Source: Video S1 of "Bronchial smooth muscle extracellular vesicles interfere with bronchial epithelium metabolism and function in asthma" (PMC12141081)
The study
The authors purify small EVs from the culture medium of human bronchial smooth muscle cells (severe asthmatic or non-asthmatic donors), add them to cultured primary human bronchial epithelium from non-asthmatic donors, and test metabolism, ciliary function and response to rhinovirus.

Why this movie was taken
It is the untreated condition (no EVs) of the ciliary beating assay, done at the 6 h time point. Single greyscale panel, no fluorescent marker described; Leica DMi8, 40x dry phase objective, 37°C, high-speed camera. The methods state 2 s at 1000 images/s (2001 images) on a 100x100 pixel zone; this file is 128x128. No scale given.

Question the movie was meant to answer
How, and how often, do the cilia beat in this small field of epithelium without added EVs?

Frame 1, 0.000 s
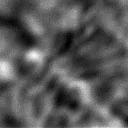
This is a patch of cultured human bronchial epithelium, in which multiciliated cells normally work beside mucus-secreting and basal cells. In airway epithelium generally, each multiciliated cell carries a couple of hundred motile cilia anchored by basal bodies at its apical surface. Dynein arms burn ATP to slide the microtubule doublets of the 9+2 axoneme, bending each cilium through a power stroke and a recovery stroke; neighbours coordinate to push mucus along. At 37°C, human airway cilia typically beat around 10 times a second, a rate tuned by ATP supply, calcium and cAMP. With no EVs added, this field gives the baseline rate against which any effect of muscle-derived EVs can be judged.

The living surface appears here at one instant of whatever beat cycle is under way. Phase contrast, which reports differences in optical thickness, shows a mosaic of dark and bright patches, with a bright oblique ridge and two very bright rounded spots. The patches and faint streaks are probably overlapping ciliary tufts and uneven cell apices; the spots could be bulging apices or mucus. Individual cilia and cell borders cannot be resolved, so one frame cannot show which areas are beating; rhythmic local changes in brightness would.

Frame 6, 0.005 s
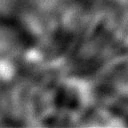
Cilia are probably already moving across part of this epithelium, while the structures around them hold still. Over the central and right-hand cells, the narrow dark cleft spreads into a broader, softer patch, a short bright streak sharpens just below it, and a curved streak appears further right. The two bright spots, the dark band beside them and the paired dark pits barely change, so the whole culture has not shifted or gone out of focus. The spots therefore fit slow or static apices or adherent mucus better than beating tufts. The ridge noted earlier is not one fixed structure: its middle persists, but both ends rearrange.

At about 10 beats per second, 5 ms would be only a twentieth of a cycle, yet the moving pattern over the central cells is entirely replaced rather than slightly shifted. Cilia do sweep fastest during the dynein-driven power stroke, but many overlapping cilia are unlikely all to be caught in it, so the label may understate the real time that passed. Two frames cannot separate power from recovery stroke, or give a frequency; that needs the same pattern to return.

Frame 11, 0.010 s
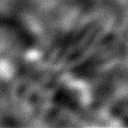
Cilia probably keep moving over the central cells, where several now seem to lie side by side. The broad dark patch with a paler centre has given way to fine, parallel oblique streaks, while the short bright streak beside them has faded. Streaks sharing one direction fit a bundle of cilia bent the same way. In airway epithelium generally, aligned basal feet orient neighbouring cilia so that their strokes add up to one flow. Overlapping phase halos could also contribute.

Activity also reaches the cells toward the lower left, where two small dark spots have appeared. The paired dark pits have merged into one oblique shadow, so they are not fixed, as the last note suggested; cilia may be sweeping over them. The two bright spots and the adjacent dark band still hold their places, which argues against whole-culture drift.

Because the file repeats images, this change appears as a single step, so its speed within the interval and stroke direction remain unknown. No earlier pattern has clearly returned, so there is still no beat period.

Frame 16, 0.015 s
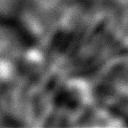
Cilia over the central cells swing through several positions here and begin to repeat them. The fine parallel streaks give way to a narrow dark cleft beside a bright oblique streak, closely resembling the opening pattern, and then to a broad dark patch with a long curved streak over the cells to the right, resembling the second. Two patterns returning in their original order, each about 12 ms of labelled time later, are hard to explain by drifting mucus or chance overlap; cilia bending back and forth would produce them.

The lower-left cells do not share that timing. Their pattern is far from its starting arrangement when the central cells have returned, and comes back one image later, after about 16 ms. Those cells may therefore beat more slowly.

Taken at face value, 12 ms would mean about 80 beats per second, far above known airway rates, so the labels may compress real time and I would not assign a frequency.

The smaller bright spot broadens toward the central cells, then rounds up again, so it is less static than I suggested: cilia may be brushing or tugging it. The adjacent dark band stays put.

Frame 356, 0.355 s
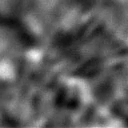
The ciliated cells keep beating in the same places and the same manner: the tissue's working state has not visibly changed across many cycles. Over the central cells oblique streaks form and dissolve along one constant axis, as expected if each cell's basal bodies fix its beating plane.

The field does not share one rhythm. The central pattern returns about every 13 ms of labelled time, and that of the cells at the far lower right about every 12 ms, but the lower-left cells need nearly 16 ms. Each group probably belongs to a different cell or set of cells running at its own rate. Sparse sampling could distort each period, but it would not make a single shared rhythm look like several.

The dark band flickers far less than the beating areas, so it is probably an unciliated part of the surface. The hooked bright ridge and the two-lobed pit beside it persist, so no cell has visibly detached and the surface is not drifting. The smaller bright spot repeatedly stretches toward the central cells and recoils without being carried away. It is probably an apex or mucus tethered to the surface and tugged by neighbouring cilia.

About 80 beats per second is implausible for airway cilia, so the labels probably compress time. Beating is sustained without EVs, but its absolute rate remains unsettled.

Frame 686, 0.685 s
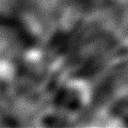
The ciliated epithelium is still beating without EVs, with no visible loss of activity or change in which areas move. Over the central cells, fine parallel streaks again give way to a broad dark patch with a short bright streak beside it, along the same oblique axis as before. The cilia therefore probably keep both their ATP supply and their fixed beating plane.

A dark spot near the lower cells is strong at the two latest returns of that bright streak, which could suggest coupled tufts. Over the whole interval, however, it recurs about every 15 ms of labelled time, the streak about every 13 ms, and their strengths are not related. The two tufts therefore probably run at their own rates and only sometimes coincide; shared fluid or mucus is not locking them together here. The central return is not exact: an elongated dark mark between these areas is much fainter afterwards, so tufts may vary from beat to beat, or sparse sampling may catch different phases.

The dark band, bright spots and hooked ridge remain anchored, arguing against culture drift. The absolute frequency remains unresolved.

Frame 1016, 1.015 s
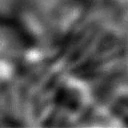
The ciliated cells keep beating without EVs, and the state of the epithelium has not visibly changed. The central cells again show fine, parallel oblique streaks, replaced by a dark patch and then restored about 12 ms later by the labels, so this is a recurring arrangement of cilia in a fixed beating plane. The dark band, bright spots, hooked ridge and two-lobed pit stay put, so there is still no sign of detachment or drift.

The lower-left cells are active too: faint, steeper streaks alternate with a dark spot in a pale ring, and the pattern still takes close to 16 ms to return. Their axis is turned by roughly 15–20 degrees from that of the central tufts and is less uniform, so neighbouring beating planes may be imperfectly aligned, as human bronchial cultures can show, with swirls of beating direction (PMC7242329).

The dark spot near the lower cells is weak here although the central bright streak is back, as expected if the two tufts keep separate rhythms. With only three or four distinct images per apparent cycle, true frequency and stroke direction remain unresolved.

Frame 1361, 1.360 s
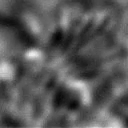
The ciliated cells are still beating without EVs, and their working state has not visibly changed. The central pattern again returns after about 12 ms of labelled time at this point and about every 13 ms over the whole interval, and that of the lower-left cells after about 16 ms, as before. Neither rhythm has slowed detectably, although the absolute frequency remains unresolved.

The central tufts alternate between a short bright streak beside a dark cleft and, as now, a row of separate bright patches along their far edge with parallel dark streaks between them. These are probably neighbouring bundles of cilia bent the same way, which supports a shared beating plane, though overlapping phase halos could contribute.

The lower-left cells do not keep step: their dark spot in a pale ring is present at one return of the central pattern but not at the one before, because they run more slowly. The smaller bright spot flattens but stays tethered, and the ridge and two-lobed pit hold their places.

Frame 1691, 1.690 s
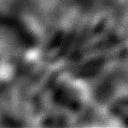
The ciliated cells are still beating without EVs, and their working state has not visibly changed, but different parts of the field repeat with different fidelity. The cells on the right return to nearly the same pattern after about 12 ms of labelled time, and the lower-left cells after about 16 ms. The central cells do not repeat this time: pale oblique streaks and a dark spot toward their far edge keep their axis, but a bright streak now lies beside the upper end of the hooked ridge, where 12 ms earlier there was only diffuse haze. Two tufts of slightly different rate meet here, so their overlap would be expected to change from beat to beat; irregular beats or sparse sampling could contribute.

Cells at the far lower right are active too, alternating between a dark arc and a paler surface at about the same rate as the right-hand cells. The smaller bright spot, flattened at 1.360 s, has rounded up again, which fits an elastic tether. The dark band and two-lobed pit hold their places, so beating appears sustained, but its absolute frequency remains unresolved.

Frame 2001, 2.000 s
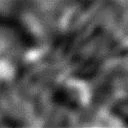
The ciliated cells are still beating at the end of the recording without EVs, with no visible loss of activity. Over the central cells, separate dark oblique marks give way to a hazier patch with fine parallel streaks, and similar patterns return after about 12 ms of labelled time, along the same axis. The cilia have therefore probably kept their beating plane. The repeats are imperfect: this time the streak beside the upper end of the ridge shrinks to a small patch. The lower-left cells still take about 16 ms, so the difference in rate between cell groups has lasted throughout.

The smaller bright spot again stretches toward the central cells without leaving, as tethered mucus or an apex would. The ridge, dark band and two-lobed pit stay anchored.

Sparse sampling alone does not explain the rhythm. With correct labels, about 250 distinct images a second would follow a 10-per-second beat smoothly, whereas neighbouring images differ strongly. The labels probably compress time, so this movie shows sustained, locally patterned beating but cannot give its absolute frequency.

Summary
This cultured bronchial epithelium beats its cilia throughout the recording without added EVs, with no loss of strength. In airway cilia generally, ATP-driven dyneins slide the axoneme's doublets, and basal bodies set each cilium's beating plane. Here, cilia over the central cells already move between 0.000 and 0.010 s, when a dark cleft gives way to parallel oblique streaks. Similar patterns return along that axis, which stays the same to within a few degrees, at 0.685, 1.360 and 2.000 s.

The field does not share one rhythm. In labelled time the central and right-hand cells repeat about every 12–13 ms, while the lower-left cells repeat about every 16 ms, and this difference lasts from start to end. The kymograph, taken along the right edge, shows bands about every 12 ms with no lasting pause, although their strength waxes and wanes.

The dark band hardly flickers and is probably unciliated. It, the hooked ridge and the two-lobed pit hold their places, so the tissue does not drift. A bright spot, probably mucus or an apex, stretches repeatedly (for instance at 2.000 s) yet stays tethered.

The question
The movie answers this partly. How the cilia beat is fairly clear: tufts swing repeatedly in place, each along a stable axis, and separate groups keep separate rhythms. The beat of the lower-left cells shows no measurable link to that of the central cells, although the two halves of the lower-left group are tightly linked.

How often they beat is not answered in absolute terms. Taken literally, 12–16 ms means about 60–80 beats per second, far above the roughly 10 known for healthy human bronchial cilia (10.7 per second in PMC4893823). The labels probably compress time, but the factor is unknown. Relative rates are more secure: the lower-left cells appear about a fifth slower than the others, unless sparse sampling has folded one of the rhythms. With only three or four distinct images per cycle, power and recovery strokes cannot be separated. This movie alone also cannot show any EV effect, and with such differences inside one small field, many cells would have to be sampled to find one.

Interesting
1. Neighbouring ciliated areas seem to run at different rates. In zebrafish nose, cilia also beat in stable patches of different frequency, matching single cells and limiting synchrony to short distances (PMC9940908). Confidence is high that rhythms differ, lower for which is faster. The original recording, with membrane labelling, would test whether each patch is one cell.

2. Rhythm strength at the right edge waxes and wanes, stronger in the bright strip near 0.6–1.2 s and weaker near 0.5–0.6, 1.2–1.3 and 1.6–1.9 s; the dark strip does not follow it. Several close rates occur there, so overlapping tufts drifting in and out of phase would explain it. Irregular beating of one tuft could look similar. Confidence is moderate.

3. The bright spot stretches toward the central cells in time with their beat, then recoils. It is probably tethered and tugged by those cilia, as mucus on a secretory cell would be, which would also load them. The link to the central rhythm is clear; the spot's identity is not. Mucin staining, or washing with a reducing agent while recording beating, would test it.

4. The central and lower-left tufts lie along axes about 20 degrees apart, suggesting incomplete planar alignment. Confidence is moderate. Basal-foot staining with bead tracking would show whether alignment limits transport.

